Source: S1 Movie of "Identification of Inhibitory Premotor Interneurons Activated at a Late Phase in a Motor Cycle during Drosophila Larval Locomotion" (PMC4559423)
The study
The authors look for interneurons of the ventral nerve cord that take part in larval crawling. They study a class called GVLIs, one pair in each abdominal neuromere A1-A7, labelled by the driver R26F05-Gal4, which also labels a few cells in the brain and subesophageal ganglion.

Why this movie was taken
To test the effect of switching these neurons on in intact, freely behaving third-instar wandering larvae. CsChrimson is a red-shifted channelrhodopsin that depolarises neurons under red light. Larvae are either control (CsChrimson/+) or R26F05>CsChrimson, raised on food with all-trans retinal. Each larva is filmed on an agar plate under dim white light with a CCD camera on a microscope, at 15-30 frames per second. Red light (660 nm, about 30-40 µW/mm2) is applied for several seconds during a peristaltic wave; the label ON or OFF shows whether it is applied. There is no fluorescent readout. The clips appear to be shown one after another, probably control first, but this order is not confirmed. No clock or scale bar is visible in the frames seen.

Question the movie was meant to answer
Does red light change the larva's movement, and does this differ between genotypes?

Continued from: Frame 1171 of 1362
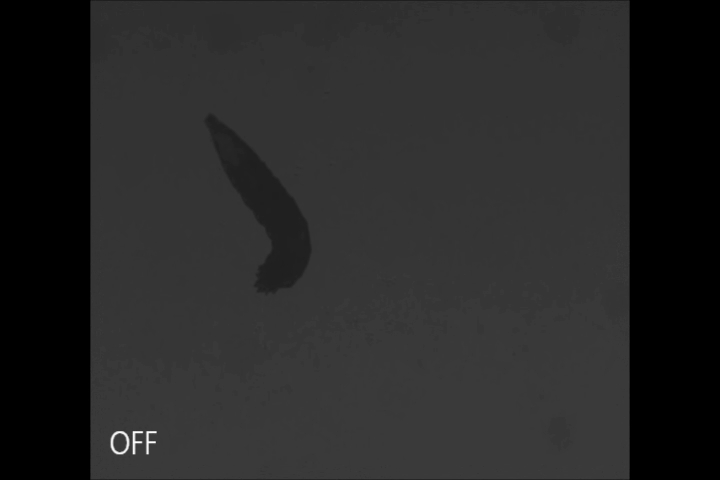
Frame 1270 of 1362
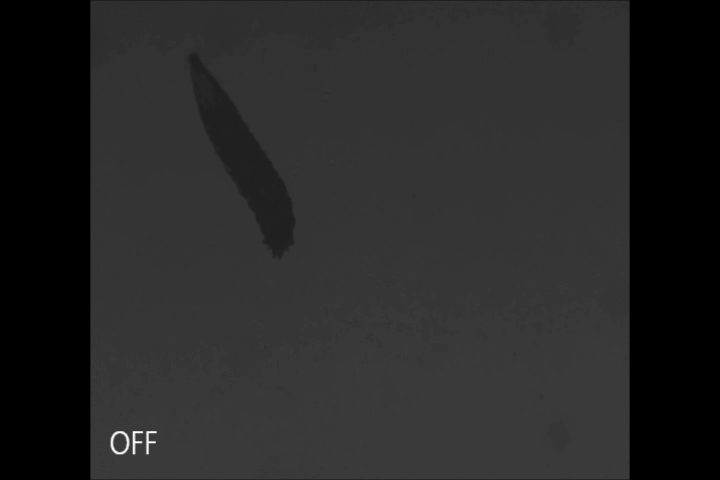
The R26F05>CsChrimson larva is now crawling forward in repeated strides with the light OFF. The wave suspected at the tail in the last note does reach the front: about 33 frames after that tail step the head pushes out by roughly 15% of body length. The tail is then drawn forward while the head stays in place, the anterior end blunts, and the head extends again by about 15%. This tail-then-head order fits motor neurons being recruited from posterior to anterior neuromeres. The tail also moves during the last reach, so another wave is probably starting there just as the interval ends.

The body straightens as the old bend shrinks toward the tail, probably as left and right muscle activity becomes more even.

The two head reaches begin about 54 frames apart (roughly 2-4 s at the recording rate), close to the control's 52-frame stride. The earlier pausing therefore does not reflect an animal unable to crawl steadily, and this rhythm is a much better baseline: a stall under the next light would point more strongly to the labelled neurons.

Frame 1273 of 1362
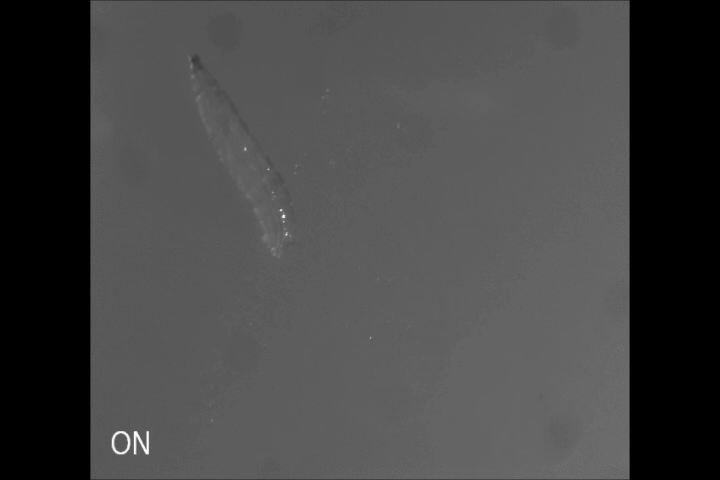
The R26F05>CsChrimson larva enters its second stimulation period without a visible response. With the light now ON, its head tip, tail and slight posterior bend match their positions three frames earlier, about 0.1-0.2 s at the recording rate. The GVLIs are probably already depolarised, but any effect on motor neurons has not yet produced movement. The lack of an immediate whole-body shortening gives no hint of broad muscle excitation, although it is too early to exclude it.

The starting state is more informative than last time. The larva is nearly straight, was striding repeatedly, and has a long, slender front end, so its anterior segments have probably just re-elongated. The tail had been drawn forward during that reach, so a new wave is probably in the posterior abdomen, but no clear block of folded segments confirms it. If crawling continues unchanged, this wave should run on to the front, and the next head reach should begin within about 55 frames of the last one. A planted tail and still head without a turn would instead support GVLI-driven suppression.

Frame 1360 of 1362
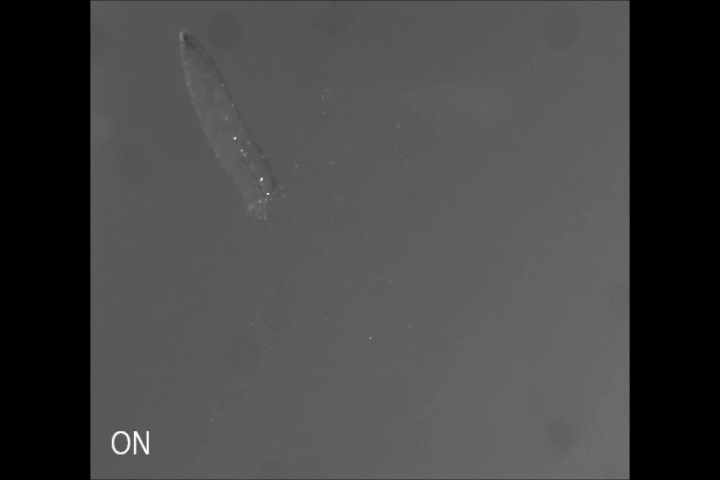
The R26F05>CsChrimson larva stalls again under red light, then recovers while it is still ON. The wave that had left the tail was arrested on its way: segments between about a third and halfway along the body creep forward for only about 6 frames, then stop, and no contraction reaches the front. For the next 45 frames (roughly 1.5-3 s at the recording rate) head, abdomen and tail stay almost fixed and the body neither turns nor shortens. GVLI depolarisation is therefore probably suppressing motor recruitment or its spread, not contracting many segments together.

The tail then advances by about a tenth of body length and the new wave reaches the front in about 25 frames, with the head reaching forward by about 13% as the tail steps again. Tail-to-head propagation thus returns at about the control's speed, perhaps as channel current or neuronal firing declines.

This head reach begins about 96 frames after the previous one, against 54 between reaches before light. This repeat, without a turn, strengthens the case for a light-dependent stall, which the control did not show. Yet chance pausing or the labelled brain cells could contribute, and the clip is nearly over with no second light-off seen.

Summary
Larval crawling depends on motor neurons recruited neuromere by neuromere, normally from tail to head. Body-wall muscles shorten each segment, then relax as fluid pressure extends the head. The control larva, named by the opening title card (frames 61-517), crawled forward with a stride of about 52 frames. In each light period (193-277 and 430-517, each about 3-6 s at the recording rate) a wave already under way ran to the head and a new one crossed the body in about 30 frames. Between them, with the light off, it swept its head to both sides and took a new heading.

The R26F05>CsChrimson larva (577-1360) turned and stepped forward before stimulation. Under the first light (718-853) its wave died out within about 15 frames, its abdomen lay still for about 80 (2.7-5.4 s) while its head still bent, and then a new wave ran. After light-off it finished that stride, turned, stepped backward (about 1010-1040) and was striding again by 1270. Under the second light (1273-1360) a wave stopped within about 6 frames, the whole body stayed still for about 45, then stepping resumed. GVLI activation probably suppresses motor recruitment, temporarily. Other work describes GVLIs as glutamatergic cells that inhibit motor neurons (PMC4829418) and relax muscles when activated (PMC8134441).

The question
Yes for these two animals, with limits. Red light interrupted crawling in the R26F05>CsChrimson larva but not in the control. The control's tail steps straddling light-on were about 61 and 53 frames apart, against 52 in the dark, while the other larva stalled at 718-853 and 1273-1360. The second stall is stronger evidence, because it followed repeated strides, involved no turn, and delayed the head reach to about 96 frames after the last, against 54 before. Neither stall was permanent, and neither showed whole-body shortening, which favours arrested or suppressed waves over broad excitation. In a companion movie of a dissected larva of this genotype, a contraction stopped partway along the body when a few neuromeres were lit, though earlier and later ones crossed it.

The movie shows one larva per genotype and two stimulations each. The CsChrimson larva also paused without light (877-1160), and labelled brain cells could contribute.

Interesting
1. Crawling returned while the light was still ON, about 100 frames after light-on in the first stimulation and 50 in the second, and the recovered waves crossed the body in about 25 frames, as fast as the control's. Light therefore seems to stop waves in flight and delay new ones, without slowing a wave once it has escaped. Channel current or GVLI firing may decline, or the circuit may compensate. I am fairly sure of the recovery, but not its cause. Recording GVLIs and motor neurons during prolonged light, or comparing pulsed with steady light, would separate these.

2. During the first stall the head bent, drew in and swung while the abdomen and tail stayed still. Anterior circuits for steering may escape GVLI-driven suppression, since the labelled pairs lie in A1-A7. Confidence is low to moderate: the second stall lacked head movement, and turning held the tail still without light. Stimulating single neuromeres while imaging thoracic and abdominal motor neurons would test it.

3. Both larvae turned or swept their heads within roughly 50-55 frames of light-off, and the CsChrimson larva later stepped backward. The control's sweeps cannot come from GVLI activation, so turning could be a response to dimming or spontaneous; the reversal could be an after-effect. Confidence is low. Many control and CsChrimson larvae, with and without retinal and in blind backgrounds, should be compared with sham light-off times.

